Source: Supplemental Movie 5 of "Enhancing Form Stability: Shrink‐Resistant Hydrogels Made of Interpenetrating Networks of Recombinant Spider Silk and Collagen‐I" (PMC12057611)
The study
The authors mix a recombinant spider silk protein carrying an RGD cell-binding motif, eADF4(C16)-RGD, with rat tail collagen-I to make composite hydrogels. They embed fibroblasts, muscle precursor cells or heart-muscle cells in them, and test the gels' mechanics, their change in size and how the cells behave.

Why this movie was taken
It appears to belong to a group of movies (5 to 8) on long-term culture of engineered cardiac tissue. Cardiomyocytes derived from human induced pluripotent stem cells were embedded at 25 million cells per mL in 25 µL drops of gel (10 mg/mL silk protein, 1.6 mg/mL collagen-I) and cultured free floating. No external stimulation is described for these cultures. The caption gives only the movie number, so the culture day (the paper shows days 28, 56 and 98) and the exact gel are unsure. Single greyscale panel, apparently transmitted light, with no fluorescent marker. The printed clock runs from 0.00 to 9.58 s over 144 frames, about 0.07 s apart. No scale bar.

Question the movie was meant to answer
Do the cells or the surrounding gel move during the recording, and if so where, how often and how much in step?

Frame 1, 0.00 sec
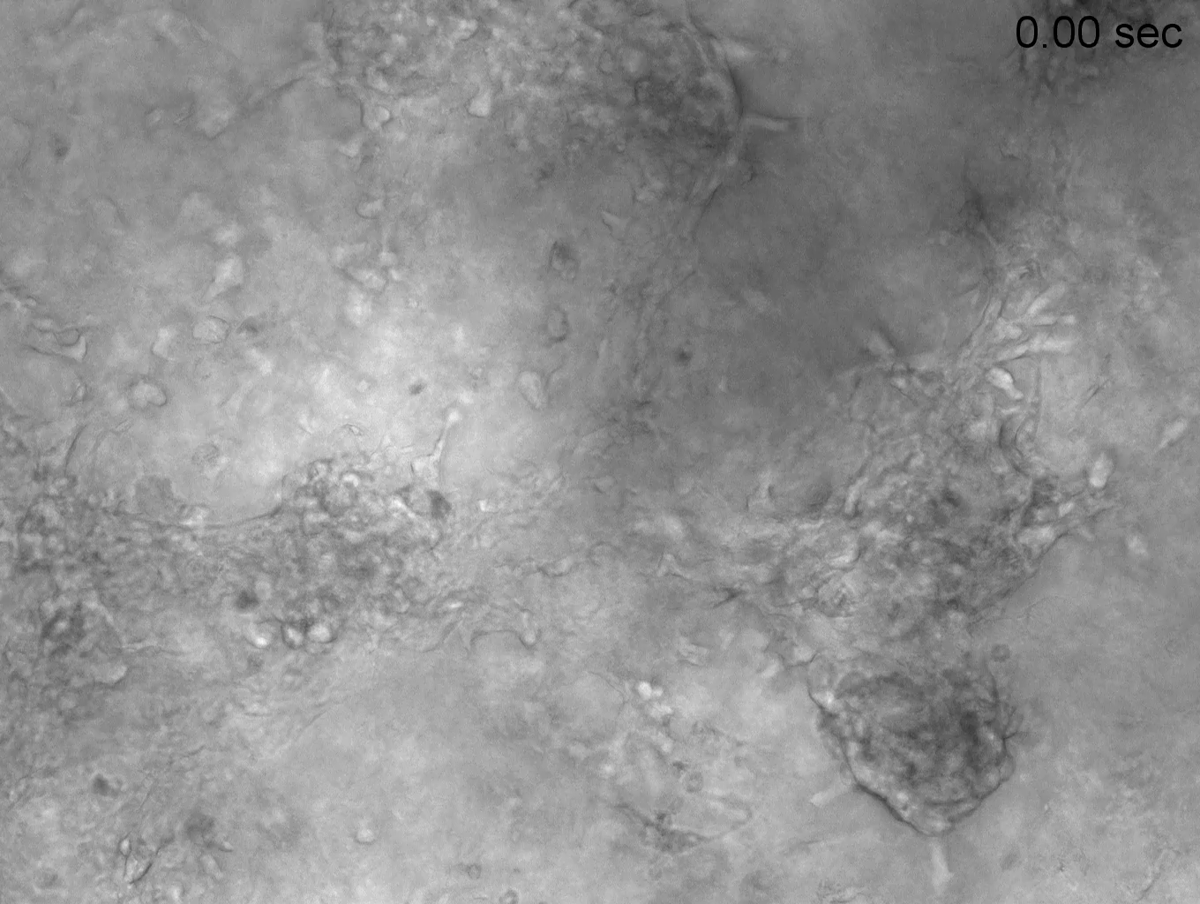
The system is a small engineered heart tissue: cardiomyocytes derived from human stem cells, held in a soft network of RGD-bearing spider silk protein and collagen-I. The cells have not stayed evenly dispersed. Many sit in dense, multicellular aggregates, joined in places by looser strands of cells, while single rounded or angular cells lie in the paler gel between them. One compact aggregate has a smooth, continuous edge, as if cell-cell adhesion and cortical tension had rounded it up. Short processes reach from it into the gel, probably anchoring it through integrins.

Such cardiomyocytes are known to fire spontaneously. Each action potential admits calcium, which triggers further release from the sarcoplasmic reticulum and lets myosin pull on actin in the sarcomeres. Gap junctions pass excitation between touching cells, and adhesions pass force to neighbours and matrix. The recording therefore asks whether the aggregates beat unpaced, whether they share one rhythm, and whether the gel moves with them. The gel could couple separate clusters mechanically, but electrical coupling needs a continuous cell path.

This single frame gives the architecture only. Without markers, it cannot show sarcomeres, calcium or cell identity, nor whether the tissue is relaxed or contracted, so it serves as the reference position for any later displacement.

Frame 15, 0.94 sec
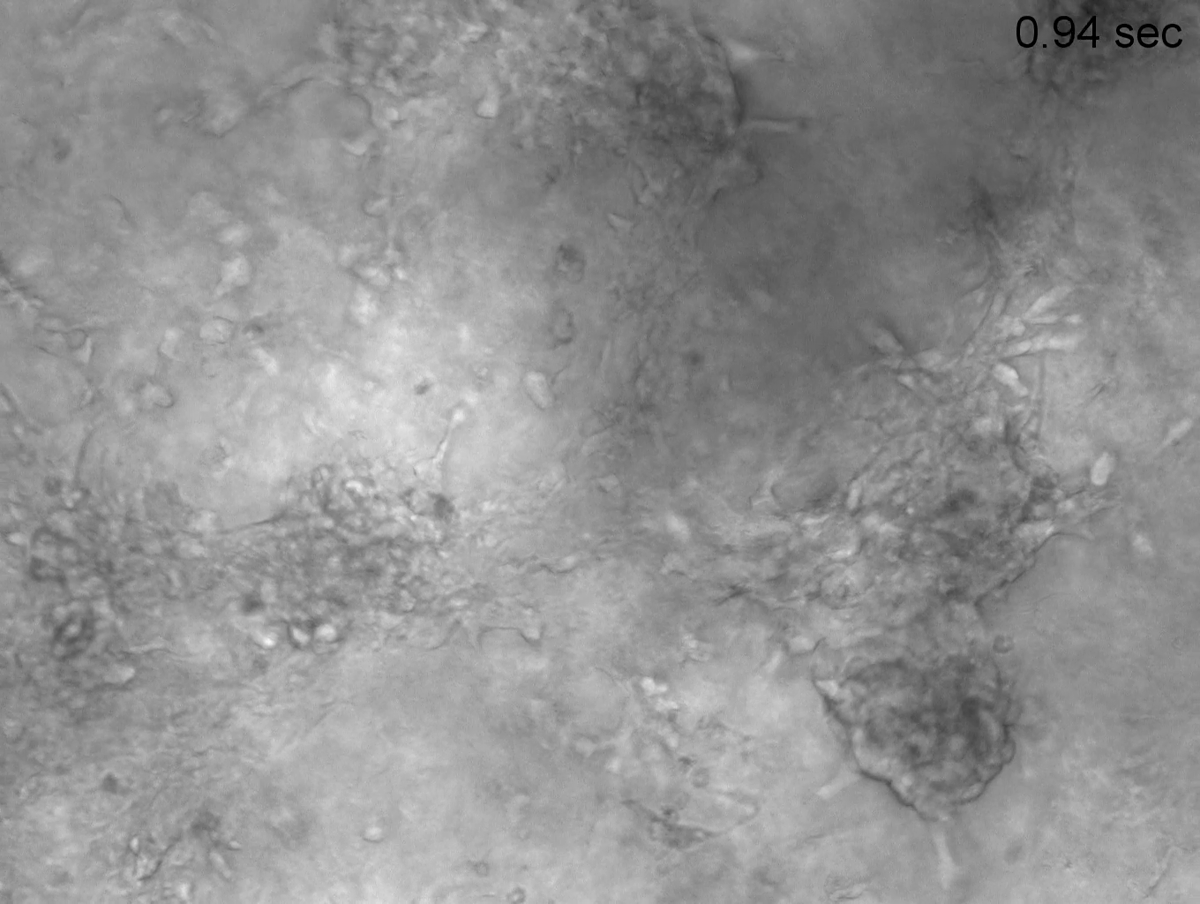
The tissue stays nearly at rest for about 0.6 s, with only a slow common creep, and then begins an unpaced contraction. By 0.94 s the larger cell mass and the clusters opposite have drawn together within themselves, losing roughly 5 to 9% of their visible area. Such a fast onset after a quiet period fits calcium-triggered sarcomere shortening, not crawling or slow gel compaction.

The compact aggregate moves about half a cell width toward the larger mass, exposing more of its anchoring process. Its free border, sides and upper margin travel almost equally, so it shortens little itself and is mainly towed by the mass and the neck of cells joining them. It also loses sharpness, probably because cells move in depth.

Scattered cells in the gel shift less, so the matrix is probably transmitting force. Separate clusters begin shortening within about 0.1 s of each other. That would suit electrical coupling, though mechanical pulling is not excluded.

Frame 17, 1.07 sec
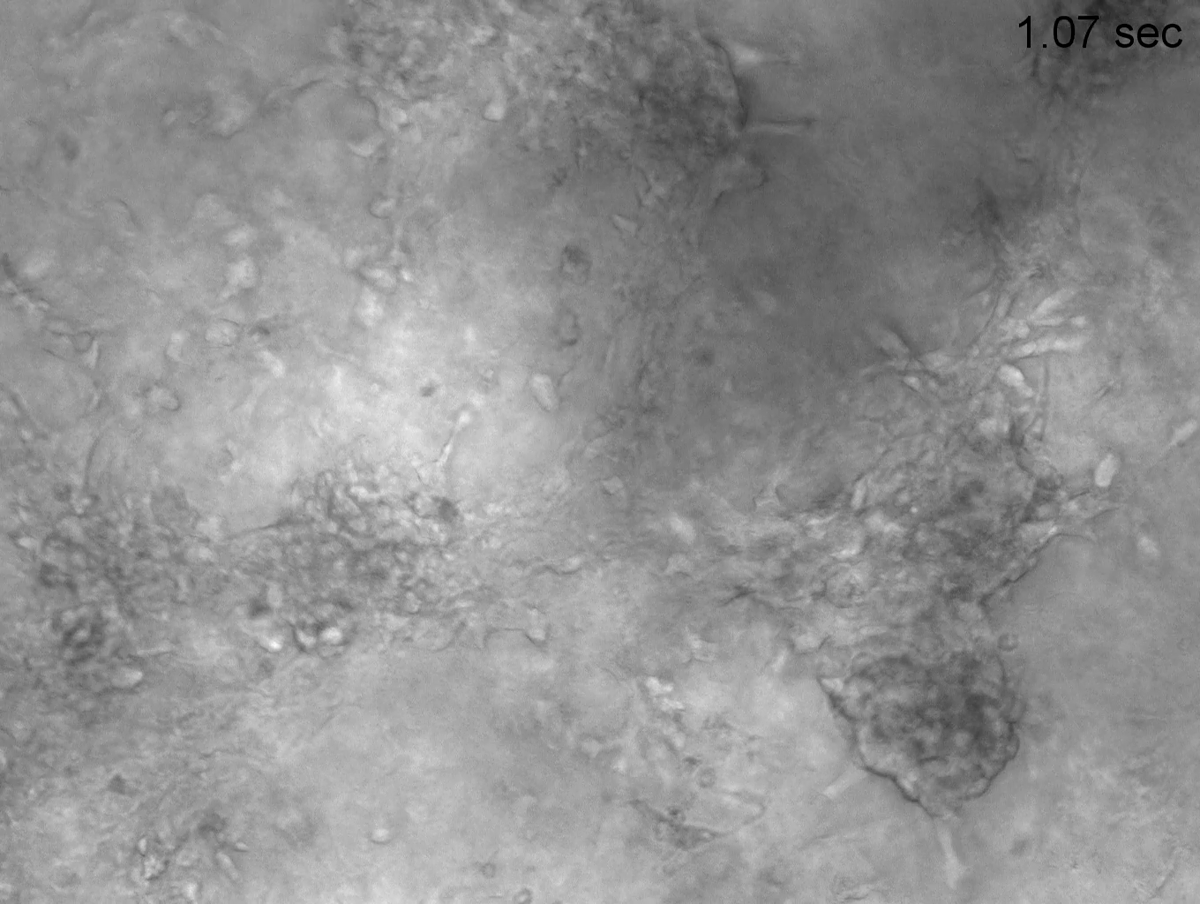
The tissue is still shortening, though it is past its fastest onset. The compact aggregate's free border keeps approaching the larger cell mass and is also carried sideways; the neck of cells between them loses more area, so myosin there is probably still pulling. The clusters opposite also keep condensing, by now about a tenth of their area.

Most clusters and isolated cells slide in the same direction, steadily over this 0.13 s. The slide is graded: the outermost of the clusters opposite travels about twice as far as the larger mass, narrowing the space between them. That unevenness shows strain within the construct on top of movement of the whole.

Isolated cells travel an intermediate distance, as expected if they ride in a silk-collagen network pulled by the clusters. Because every cluster is still losing area, relaxation has not begun. Calcium is therefore probably still high enough to keep cross-bridges cycling, although neither is visible here.

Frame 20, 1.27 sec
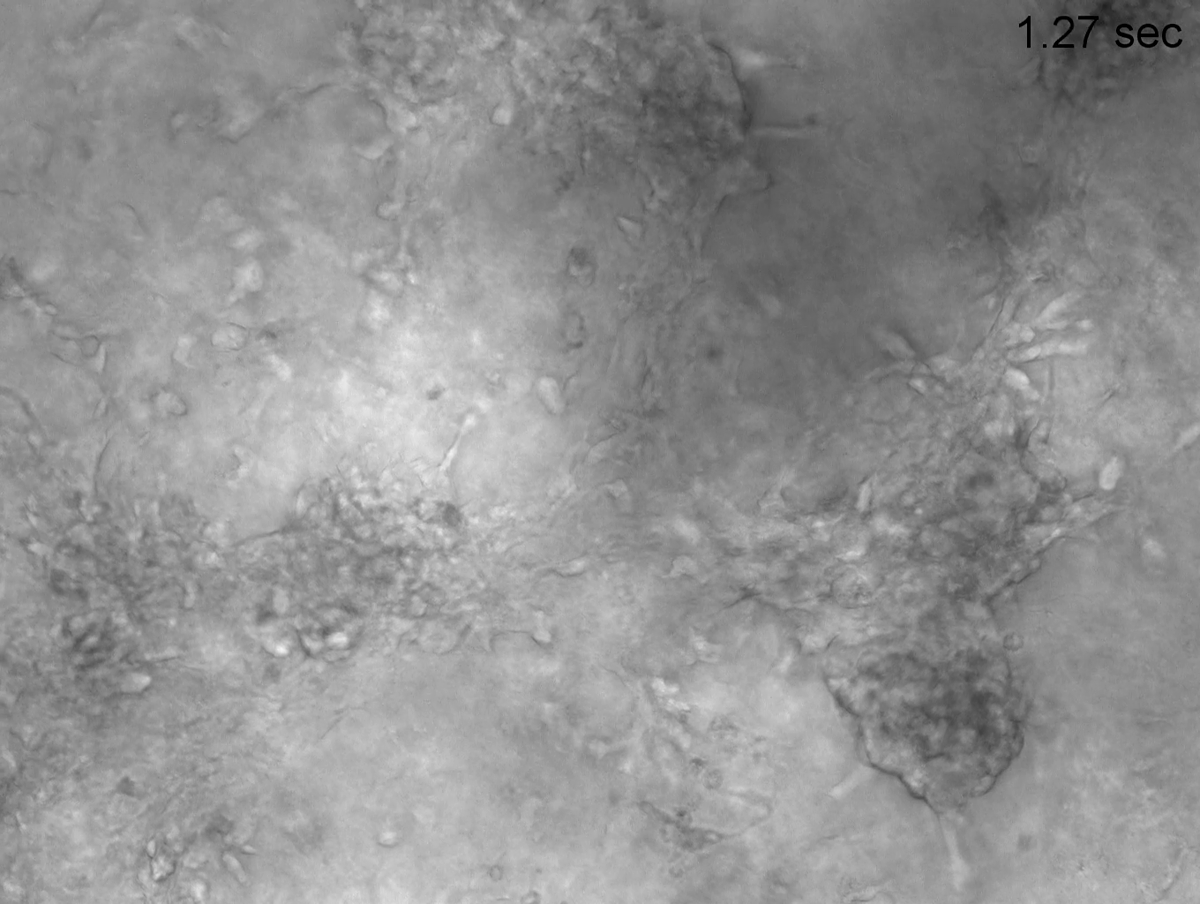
The tissue continues to contract, but it is slowing toward its peak. The compact aggregate's free border draws still closer to the larger cell mass, and the neck between them and the clusters opposite lose more area. That makes this the late part of shortening, not the tail of relaxation: active force is probably nearing balance with the elastic resistance of the silk-collagen network.

Clusters and isolated cells keep sliding the same way, less per frame after 1.21 s. The outermost of the clusters opposite travels about twice as far as the larger mass, so the space between the two groups narrows further.

Isolated cells move with the matrix around them and show no obvious shortening of their own. In places the pale gel bordering a condensing cluster is stretched by a few percent while the cells contract. This supports passive gel loaded by active clusters. Whether distant clusters are electrically coupled is still open.

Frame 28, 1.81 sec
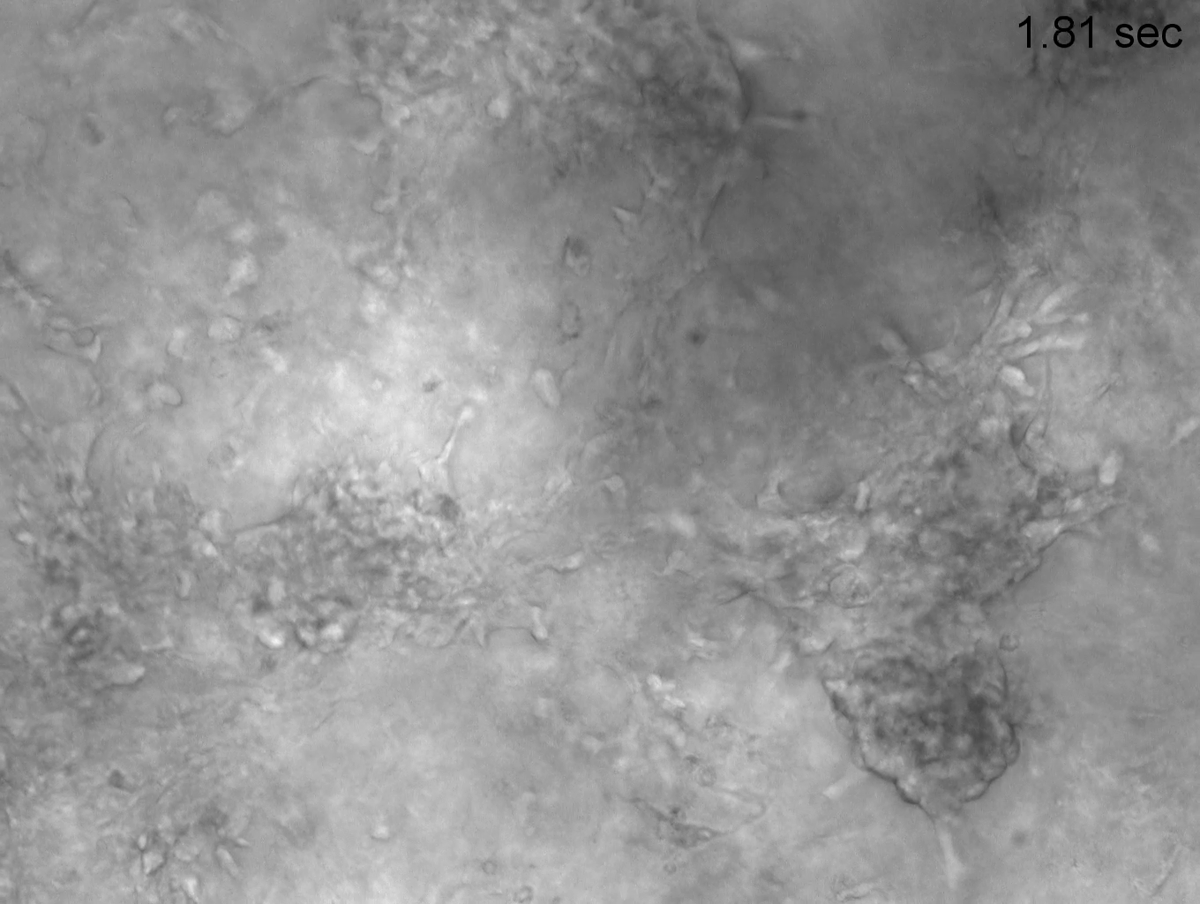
The tissue reaches peak contraction at about 1.4 s and then starts to relax. Displacement is nearly stationary from about 1.34 to 1.5 s, roughly 0.8 s after onset. Clusters, isolated cells and gel then reverse direction, slowly at first and quickly from about 1.68 s. Because they retrace the path of the first slide, this fast movement is recoil, not a second contraction.

The clusters opposite regain area first and have lost nearly half of their shortening by 1.81 s. The compact aggregate has begun to move back from the larger cell mass but remains mostly drawn in, so release is not simultaneous across the tissue. Fine texture blurs during this phase, probably as cells move back through the focal plane.

Calcium is probably being pumped into the sarcoplasmic reticulum and extruded by sodium-calcium exchange, letting cross-bridges detach while strained matrix pulls the cells home. The turnaround at the peak is the quiet phase, not a diastolic pause.

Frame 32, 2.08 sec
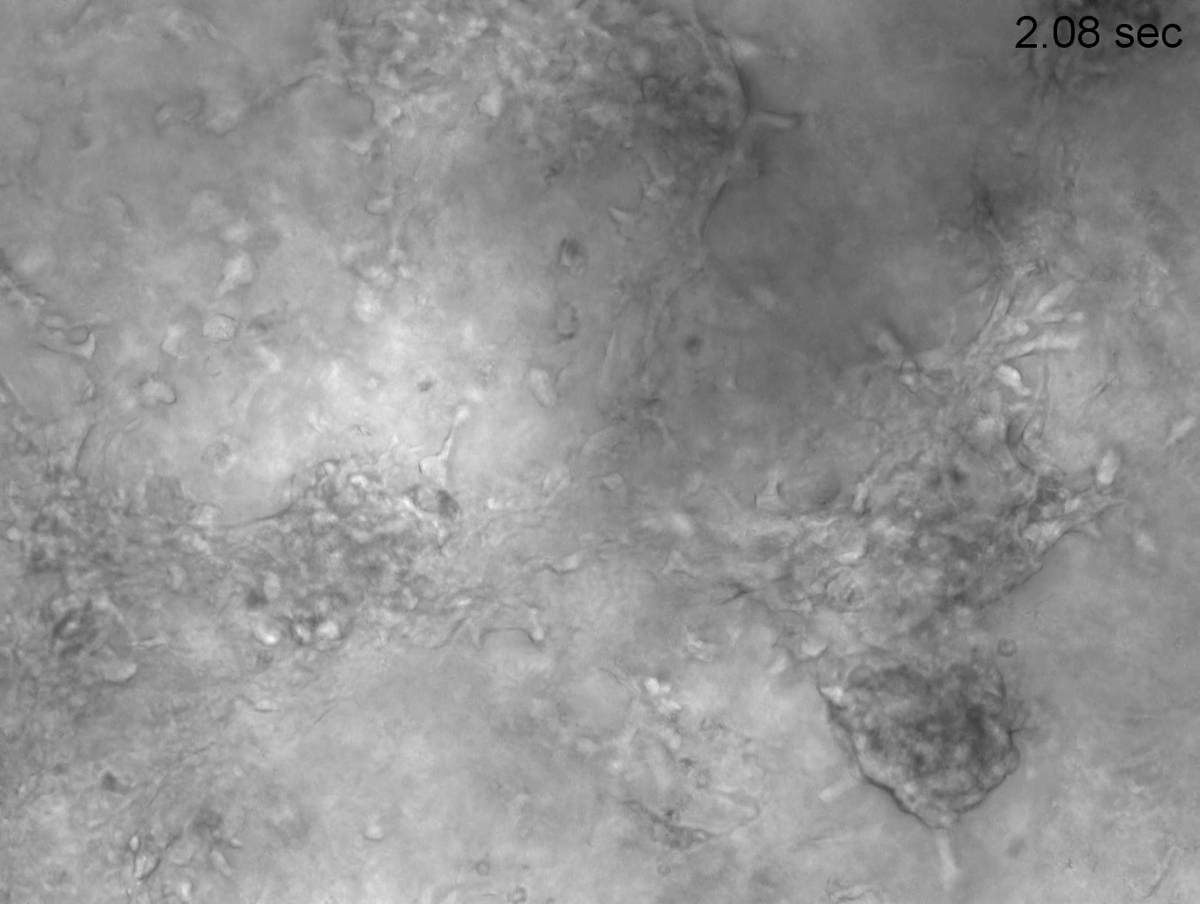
The tissue is in the fast part of relaxation. Between 1.81 and 2.08 s the compact aggregate's free border moves steadily away from the larger cell mass, covering part of the anchoring process again. The aggregate returns largely as a body while the neck of cells between it and the mass re-lengthens. Its texture sharpens as cells probably tilt back into focus.

Clusters and isolated cells slide back throughout this interval, opposite to their movement near 1.07 s and farthest in the clusters opposite. By 2.08 s those clusters have recovered about four fifths of the area they lost, but the tissue is still displaced by roughly a quarter of a cell width. Much of the local shortening is therefore released before the tissue has returned to its place.

Cross-bridge detachment probably releases the cells, while strain stored in the silk-collagen network drives the return. The aggregate recovers slightly later than the clusters opposite, which shows unequal mechanical timing, not necessarily separate electrical rhythms.

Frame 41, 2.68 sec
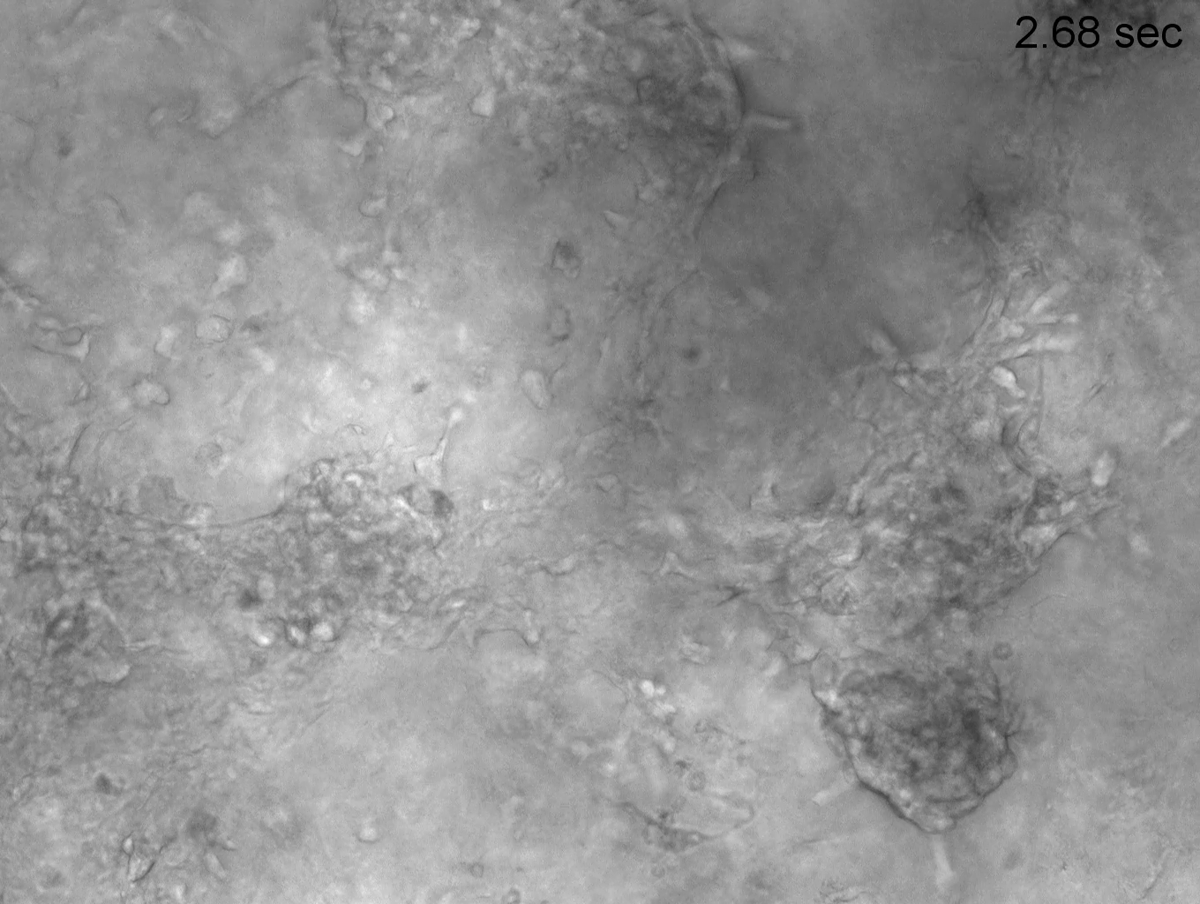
The tissue is finishing relaxation from its contraction. Clusters and isolated cells creep back together, mostly before about 2.41 s, and still lie about a tenth of a cell width from their starting places at 2.68 s. The compact aggregate travels with them; its free border settles only slightly farther from the larger cell mass.

The clusters have by now regained nearly all of their area, so little active shortening remains. What persists is a nearly uniform displacement that decays smoothly. It probably reflects strain dissipating in the silk-collagen network, or in the surroundings of the free-floating construct, where fluid drag resists instant recoil.

One cycle has therefore been seen: about 0.8 s of shortening, a brief turnaround, a fast release over about 0.5 s, and a slow tail. No new contraction is evident by 2.68 s, and the interval between beats cannot yet be stated.

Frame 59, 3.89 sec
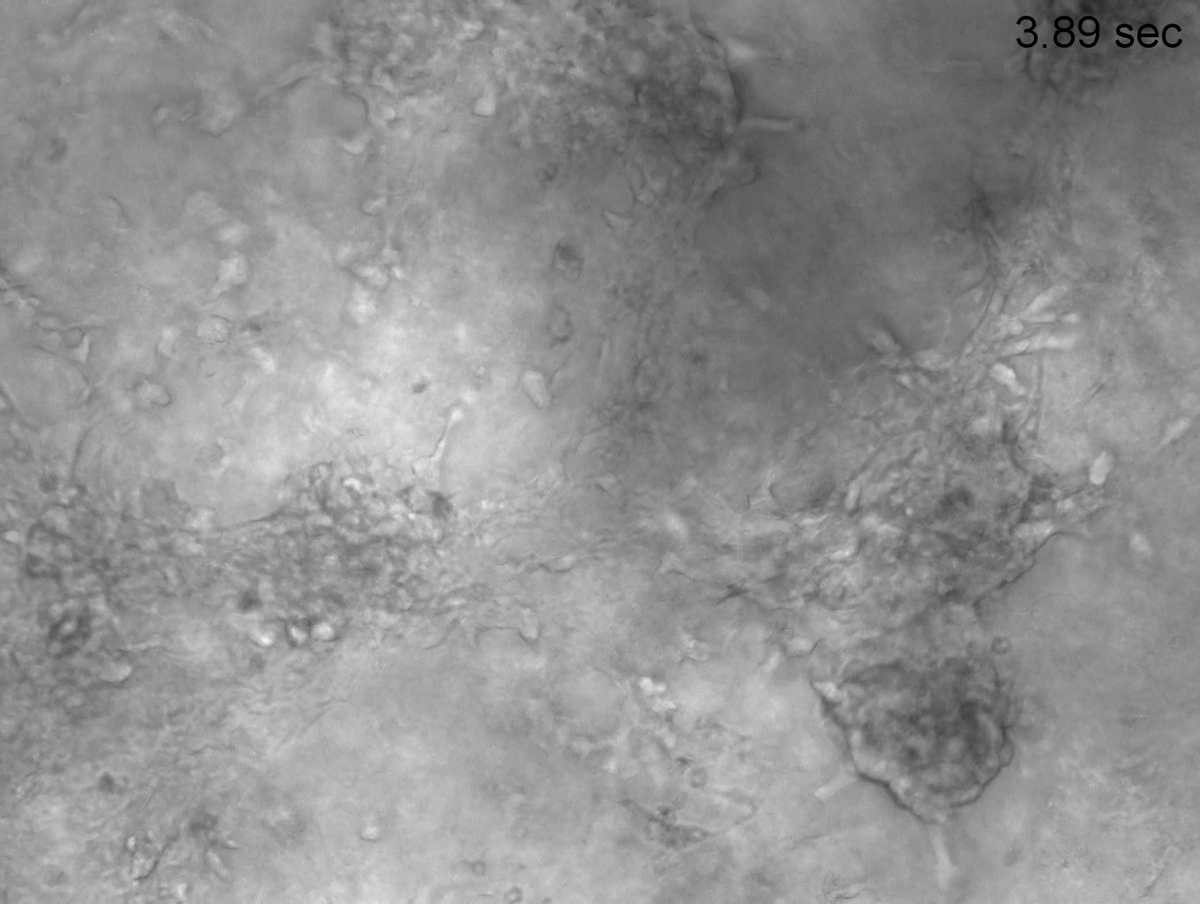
The tissue completes its slow return and then starts a second contraction. From 2.68 to about 3.6 s clusters, isolated cells and gel creep back together by about a tenth of a cell width, reaching their starting places. The onset comes at about 3.65 s. By 3.89 s the compact aggregate has been drawn toward the larger cell mass, exposing more of the anchoring process, and its texture has changed as at 0.94 s.

The larger mass and the clusters opposite start to lose area within about 0.1 s of each other, before any large common slide, while isolated cells between them have moved little. Several separate clusters shortening so nearly together favours shared excitation over drift, but mechanical pulling cannot be ruled out.

This onset follows the first by about 3.0 s, which corresponds to slow spontaneous beating. A single interval cannot show whether the rhythm is regular.

